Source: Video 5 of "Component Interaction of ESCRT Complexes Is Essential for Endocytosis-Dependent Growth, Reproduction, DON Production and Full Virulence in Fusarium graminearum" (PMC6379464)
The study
ESCRT complexes sort ubiquitinated membrane proteins on endosomes for delivery to the vacuole. The authors test which ESCRT proteins bind each other by yeast two-hybrid, delete individual ESCRT genes, and tag ESCRT proteins with GFP to see where they are in living cells of this wheat pathogen.

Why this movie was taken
It belongs to the localization part, one movie per tagged protein. FgVps36, an ESCRT-II subunit, carries GFP at its C-terminus (green), is driven by its native promoter, and is expressed in the FgVPS36 deletion mutant. Red is most likely FM4-64, a lipophilic dye taken up by endocytosis that labels the plasma membrane, septa, endosomes and vacuolar membranes; overlap of green and red looks yellow. The grey layer appears to be the transmitted-light (DIC) image. Single overlay panel, one cell, apparently a conidium (asexual spore), confocal microscope. The printed clock runs from 0 to 114.806 s; frame interval not stated. Scale bar 10 µm.

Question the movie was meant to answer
Where is FgVps36-GFP in the cell relative to the FM4-64-stained membranes, and does its position change over time?

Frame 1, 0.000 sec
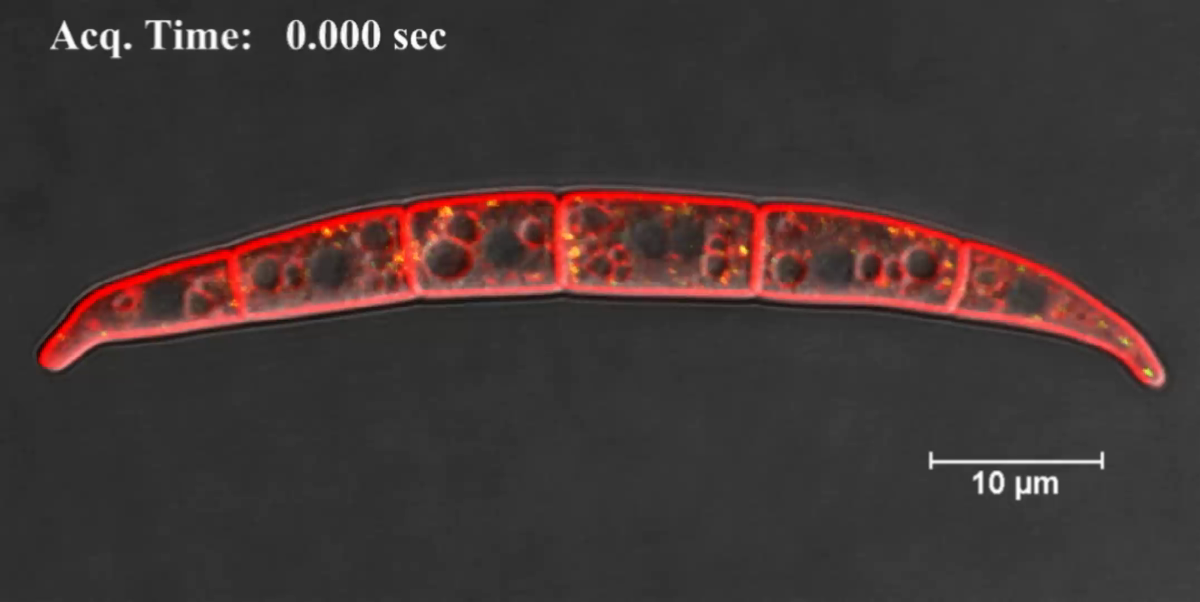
This is a *Fusarium graminearum* macroconidium, divided by five septa into six compartments, each with its own endocytic system. In yeast and other eukaryotes, plasma-membrane proteins marked with ubiquitin are internalised to endosomes. There, Vps36 in ESCRT-II helps hold the cargo by binding ubiquitin and endosomal lipid, and helps recruit ESCRT-III, which buds the cargo into internal vesicles. The multivesicular endosome then fuses with the vacuole, where the cargo is degraded. FgVps36-GFP is the only Vps36 in this strain and has its native promoter, so the movie asks which membranes it occupies and whether they move.

At the start, the dye, presumably FM4-64, has already travelled much of this route: it is strongest on the plasma membrane and septa, but also marks small puncta and the rims of round vacuoles. FgVps36-GFP sits in discrete spots, most overlapping dye-positive puncta in the cytoplasm, near septa, under the cortex and between vacuoles. It does not visibly outline the plasma membrane, septa or vacuoles. This fits recruitment to endosomes, although one frame cannot separate early from late ones. The larger smooth bodies without a dye rim, usually one per compartment, are probably nuclei. Whether the FgVps36 spots travel or stay tethered needs later frames.

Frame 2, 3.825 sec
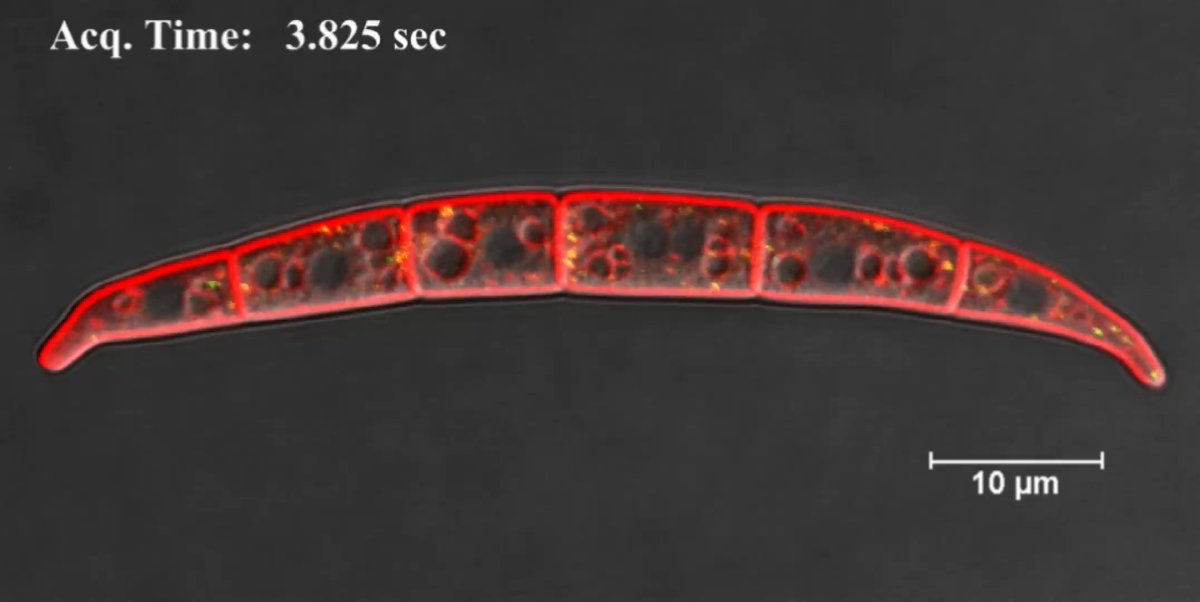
The FgVps36-bearing endosomes are already rearranging, while the larger organelles around them hold still. Over 3.8 s the vacuoles, presumed nuclei and septa keep their places, so the conidium has not drifted. The spots have changed locally: the bright one beside the septum between the fourth and fifth compartments has faded or left, the row under the cortex of the fifth compartment has regrouped, and new spots appear in both end compartments. Others stay near their original sites, such as the cortical cluster in the third compartment and a spot beside the septum at the far end of the fifth.

This mix suggests that some endosomes move while others are tethered or only jiggle. In other filamentous fungi, kinesin-3 and dynein carry early endosomes along microtubules at micrometres per second, so individual spots cannot be matched across this gap, and movement out of focus could also explain losses. FgVps36 still mostly overlaps dye-positive puncta; the few GFP-only spots could be endosomes that moved between channel exposures, if these were sequential.

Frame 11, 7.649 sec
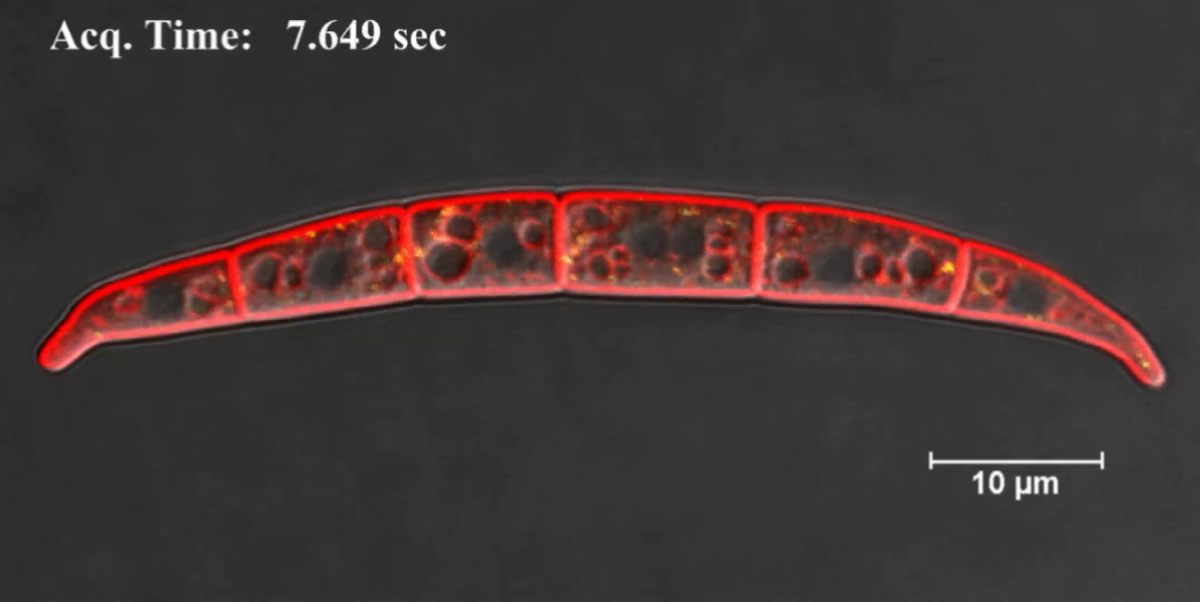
FgVps36-bearing endosomes continue to split into a mobile and a resident population. Between these two successive scans, the end compartments lose several conspicuous spots: the one near the first septum and the pair partway along the tapering sixth compartment. In the fourth compartment, a spot near one side wall disappears while a cluster appears beneath the opposite cortex; at one scan per 3.8 s, these cannot be treated as the same endosomes.

By contrast, the third-compartment cluster persists beside its vacuoles, and the spot wedged between a vacuole and the far septum of the fifth compartment stays put and looks larger and brighter. Endosomes may be gathering there, perhaps near the vacuole they will fuse with, but a focus change would look similar and no fusion is visible. The vacuolar rims still lack obvious FgVps36, consistent with ESCRT-II acting on endosomes before cargo reaches the vacuole. Fewer GFP-only spots remain, so overlap with the dye-positive puncta is, if anything, clearer.

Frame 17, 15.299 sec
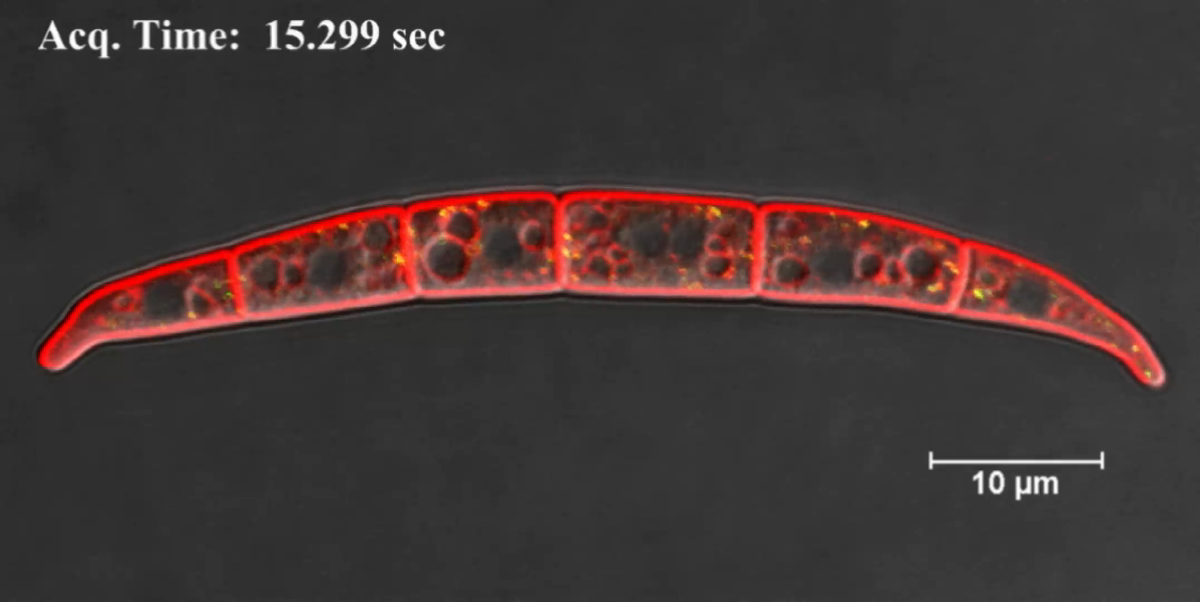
FgVps36 stays on small endosomes that keep redistributing, and even their clusters prove temporary. The bright group wedged between the vacuole and far septum of the fifth compartment breaks up by the next scan into smaller spots along the same gap; by 15.3 s it is a loose string, with another spot nearer the opposite cortex. My suggestion that endosomes were accumulating there for vacuole fusion is therefore weakened: the neighbouring vacuole shows no change in size or rim. Brief crowding in a narrow cytoplasmic passage is probably enough to explain it.

Other sites hold endosomes longer. The third-compartment cluster remains beside its vacuole, and a spot that appears beside the sixth-compartment vacuole at 11.5 s is still close by and brighter at 15.3 s. Its GFP outweighs the dye, so it may carry much FgVps36 but little endocytosed membrane, or have moved between channel exposures. Spots under the fifth-compartment cortex and near the far tip are newly in focus, of unknown origin.

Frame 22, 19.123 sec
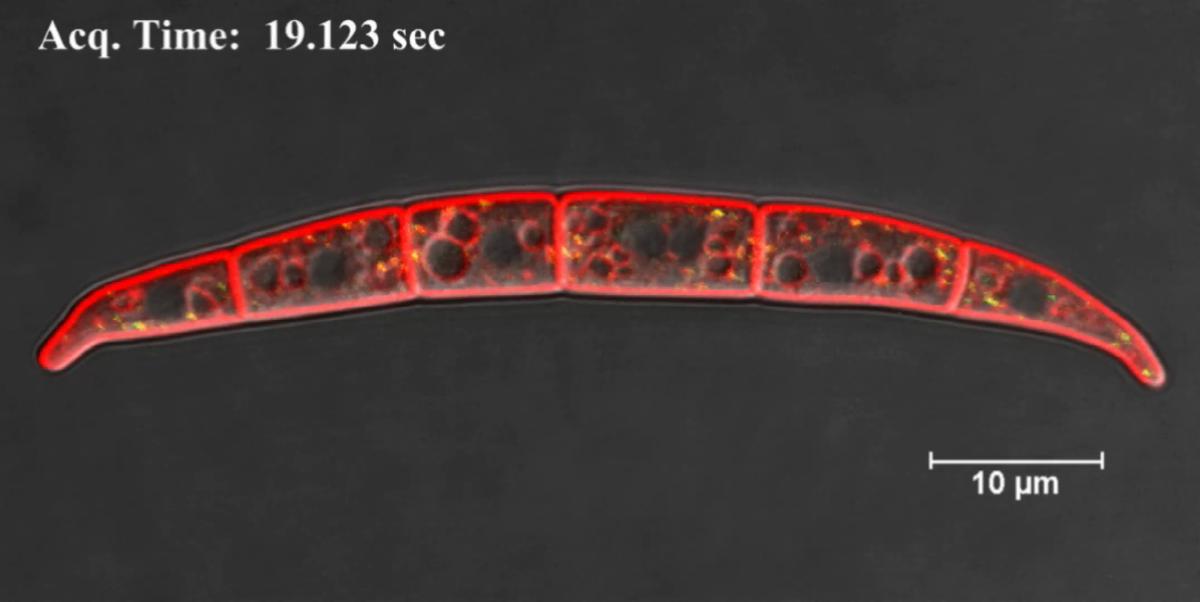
Even the longest-held endosomes now let go, so residence at one site looks temporary, and calling the third-compartment cluster resident was premature. Most of its FgVps36 signal has gone from beside the smaller vacuole, although dye-positive puncta remain there. Either the FgVps36-bearing endosomes left or shifted focus, or FgVps36 came off membranes that stayed; one 3.8 s step cannot distinguish these.

New spots lie in the same compartment, between its vacuoles and the second septum. Across that septum, the bright group touching the wall is replaced by a looser cluster about 1 µm inside the second compartment. Local rearrangement explains both changes most simply, and nothing shows an endosome crossing the septum.

Elsewhere, FgVps36 spots become prominent near the first compartment's cortex and toward the far tip, while the string beside the fifth compartment's far septum thins. The vacuoles and septa stay in place, so small endosomes are moving independently, probably by motor transport mixed with diffusion.

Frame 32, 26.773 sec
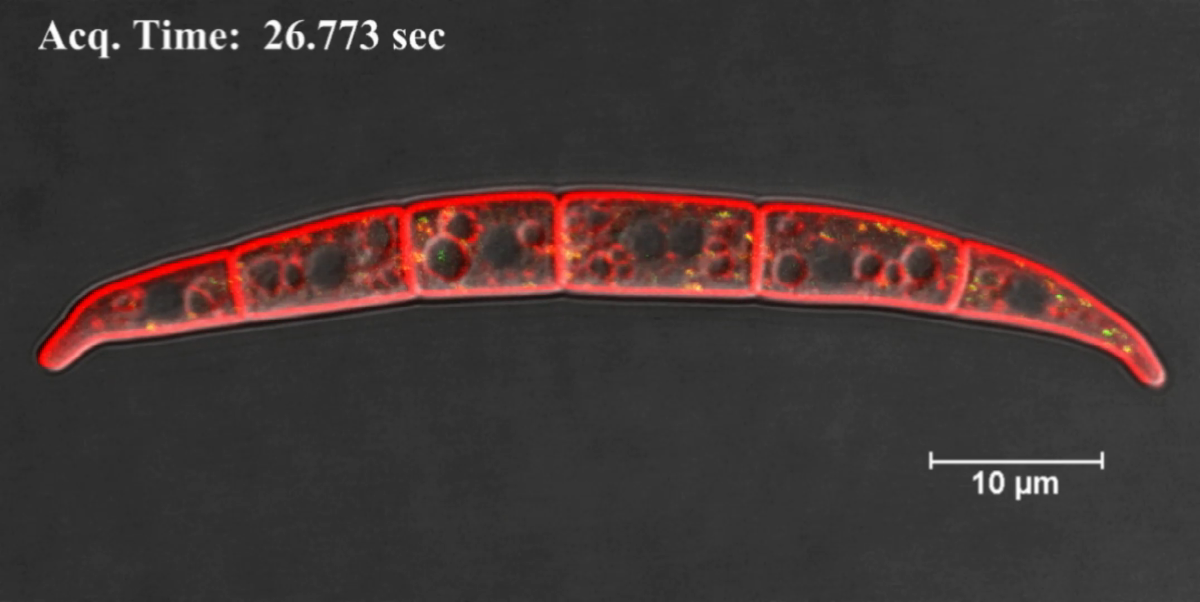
FgVps36-bearing endosomes bunch and disperse again within two scans, this time along the cortex of the fifth compartment. At 22.9 s a bright cluster forms beneath the cortex, above the vacuole nearest the far septum; by 26.8 s that site is dimmer and a string of spots extends several micrometres along the cortex. Endosomes from the cluster may have spread along a cortical track, probably a microtubule, though new arrivals would look the same. Just across the septum, a bright group in the sixth compartment likewise appears and largely goes, while spots become prominent nearer the tip.

In the third compartment, FgVps36 brightens in the gap between the smaller vacuole and the second septum. This is a different place from the cortex-side site the first cluster left, where only weak signal has come back. A few dye-poor GFP specks also lie within the outline of the large vacuole. They are more likely endosomes passing above or below it than protein in its lumen, because ESCRT-II works from the cytosolic side; one scan cannot settle this. The vacuole rims still lack continuous FgVps36.

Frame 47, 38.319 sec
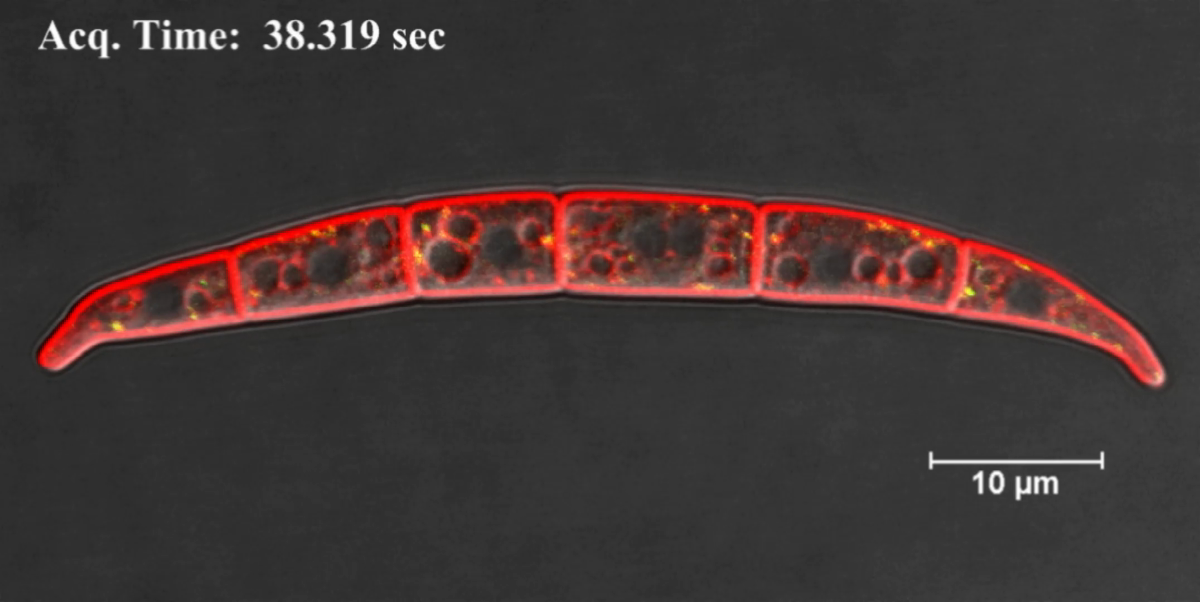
FgVps36-bearing endosomes bunch and disperse again at the fifth-compartment cortex. The string there gathers into a compact patch by 34.5 s, then spreads along the cortex by 38.3 s. Repeated use of the same strip fits a cortical track, probably a microtubule, but exchange of different endosomes remains possible.

In the first compartment, one bright spot may be followable: at each scan it lies slightly nearer the tip, shifting about 2 µm in 11.5 s. If it is one endosome, its net speed is roughly 0.2 µm/s, slower than sustained motor runs in other fungi, so short runs with pauses, or slow drift with the cytoplasm, may carry it. The sixth compartment's tip spots fade within one scan, while spots become prominent near its septum.

The GFP specks over the third compartment's large vacuole are gone by 30.6 s, supporting endosomes passing above or below it rather than FgVps36 accumulating in the lumen. Vacuoles and septa stay put, and FgVps36 remains punctate.

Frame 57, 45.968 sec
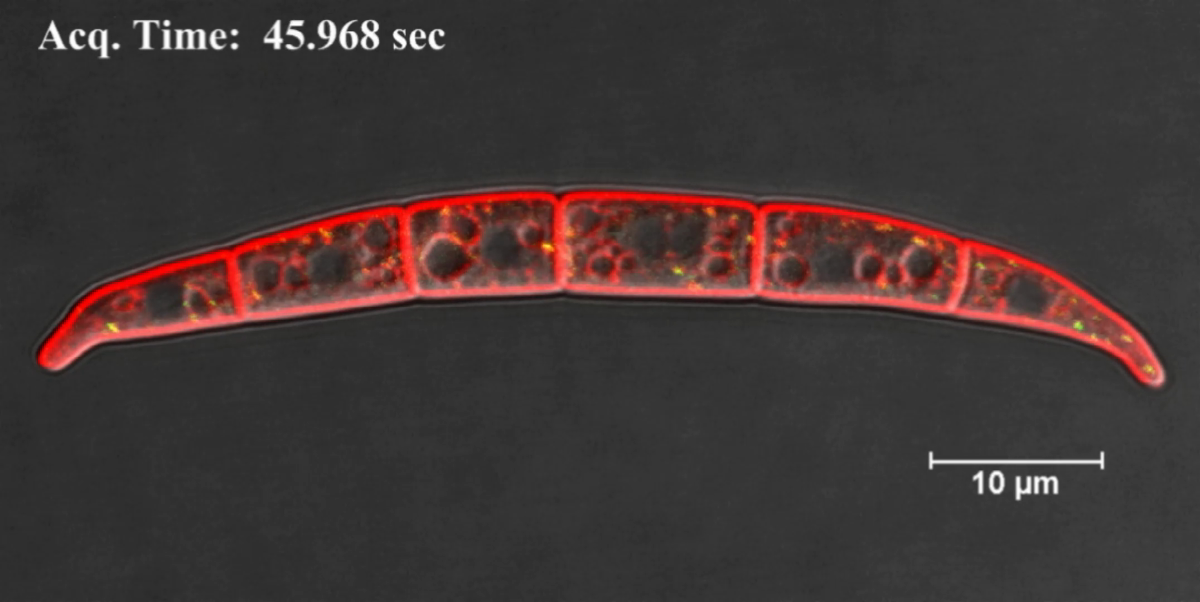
FgVps36-bearing endosomes pass through the narrow gap between the third compartment's two neighbouring vacuoles, but show no sign of merging with either. At 38.3 s their spots lie on the second-septum side of the pair; by 42.1 s a bright patch sits where the vacuoles nearly touch, and by 46.0 s most of its FgVps36 signal is gone while dye-labelled membrane remains. Endosomes probably moved in and out, though release of FgVps36 is possible. Both vacuoles persist, so this looks like a brief contact or crowding.

The first-compartment spot I was following has almost stopped, shifting about 0.3 µm in 7.6 s. If it is the same endosome, this favours intermittent movement with pauses or tethering over steady cytoplasmic drift.

In the sixth compartment, the bright group beside the septum is gone by 42.1 s, as spots appear toward the tip. Meanwhile, FgVps36 stays beside the third septum and along the fifth compartment's cortical strip, so turnover differs between sites.

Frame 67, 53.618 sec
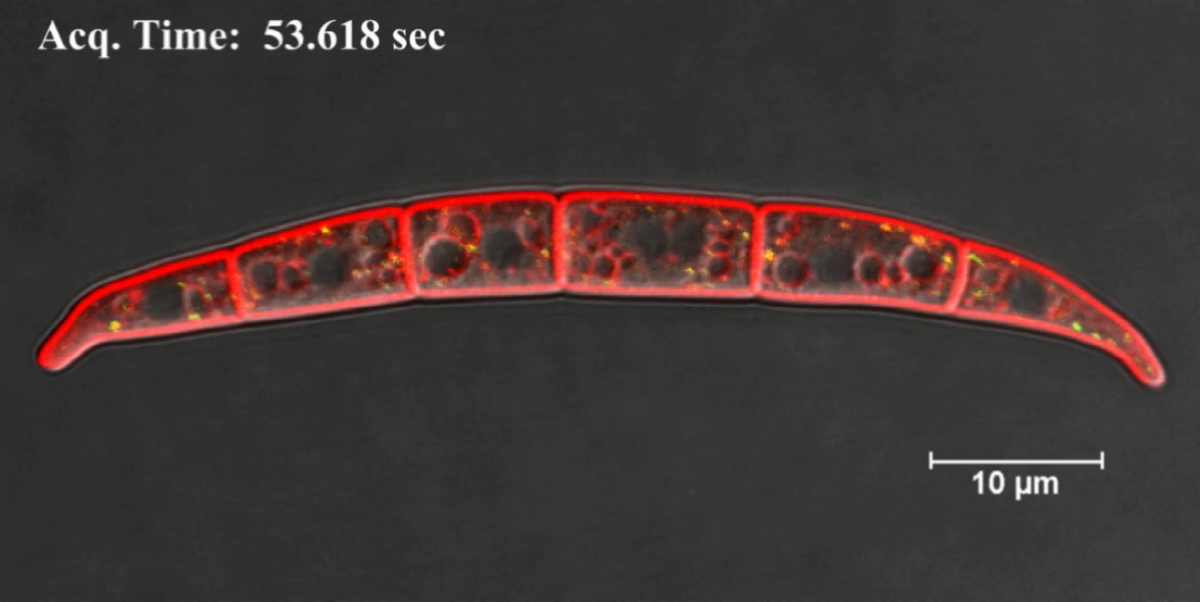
FgVps36-bearing endosomes differ sharply in mobility even within one compartment. Three spots barely move over 7.6 s: the one I was following in the first compartment, one about 1 µm inside the fourth compartment's cortex (about 0.7 µm of movement), and one partway along the sixth. These endosomes are probably paused or tethered. The last two spots stay richer in FgVps36 than in dye, so movement between channel exposures, my earlier suggestion for such spots, explains them poorly. They more likely carry FgVps36 on membrane holding little endocytosed dye.

Meanwhile, the bright group beside the third septum holds through 49.8 s, then breaks into smaller spots by 53.6 s, so that site also releases its endosomes. FgVps36 lines the gap between the third compartment's paired vacuoles at 49.8 s; by 53.6 s most of it has gone, leaving a bright spot at the gap's end facing the presumed nucleus. As this happens, dye-labelled membrane spreads across the smaller vacuole, whose dye-free area falls to less than half its value at 38.3 s. Endosomes lying over it or a slight tilt of the vacuole would explain this, and no merger is visible. The fifth compartment's cortical cluster also thins, as spots appear near both its septa.

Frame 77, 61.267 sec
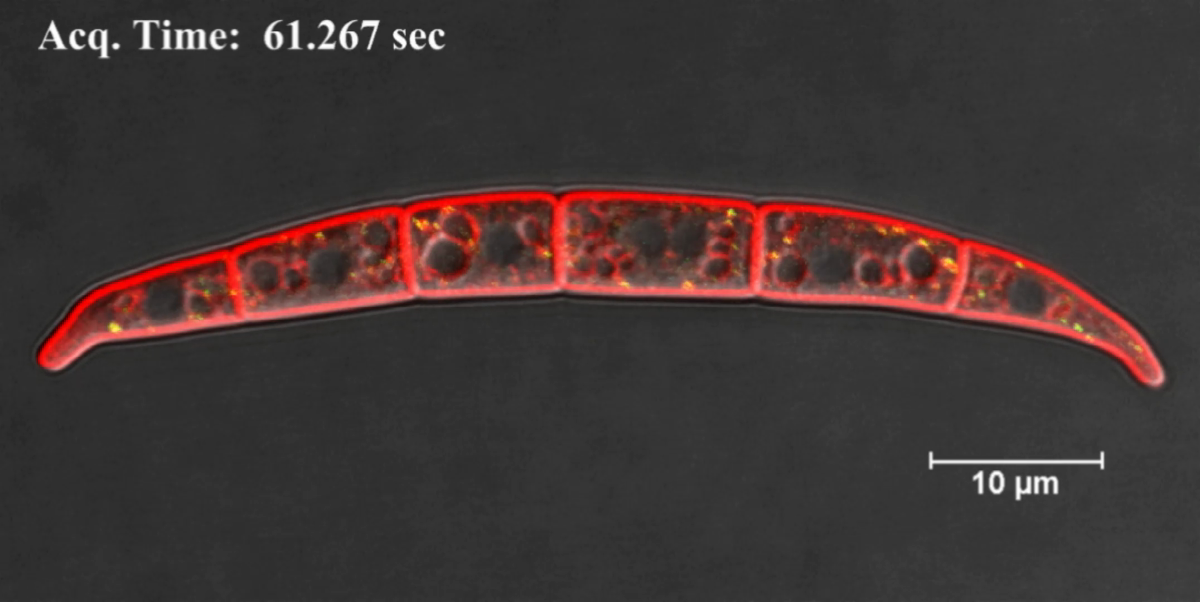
FgVps36-bearing endosomes shift between neighbouring sites within a compartment while a few remain parked. In the third compartment, a bright cluster appears by 57.4 s on the second-septum side of the smaller vacuole. By 61.3 s it has loosened into several spots that together carry nearly twice the FgVps36 signal, so endosomes are probably still arriving. They may have moved the 1–2 µm around the vacuole, though others could have come into focus. The smaller vacuole regains its clear, dye-free interior by 57.4 s, so whatever covered it left no lasting change. A bright group between the fifth compartment's vacuole and far septum likewise forms and lengthens along the gap, so this passage is revisited.

The first-compartment spot stays put, dimming at 57.4 s and brightening again, probably through small focal movements; about 15 s with little displacement strengthens the case for tethering. The FgVps36-rich spot in the sixth compartment also keeps its place, now within a short string of spots. The fourth compartment's FgVps36-rich spot has mostly faded from its site by 57.4 s, when a dye-richer spot about 1 µm away, beneath the cortex, brightens; the first may have moved there, but the two cannot be matched.

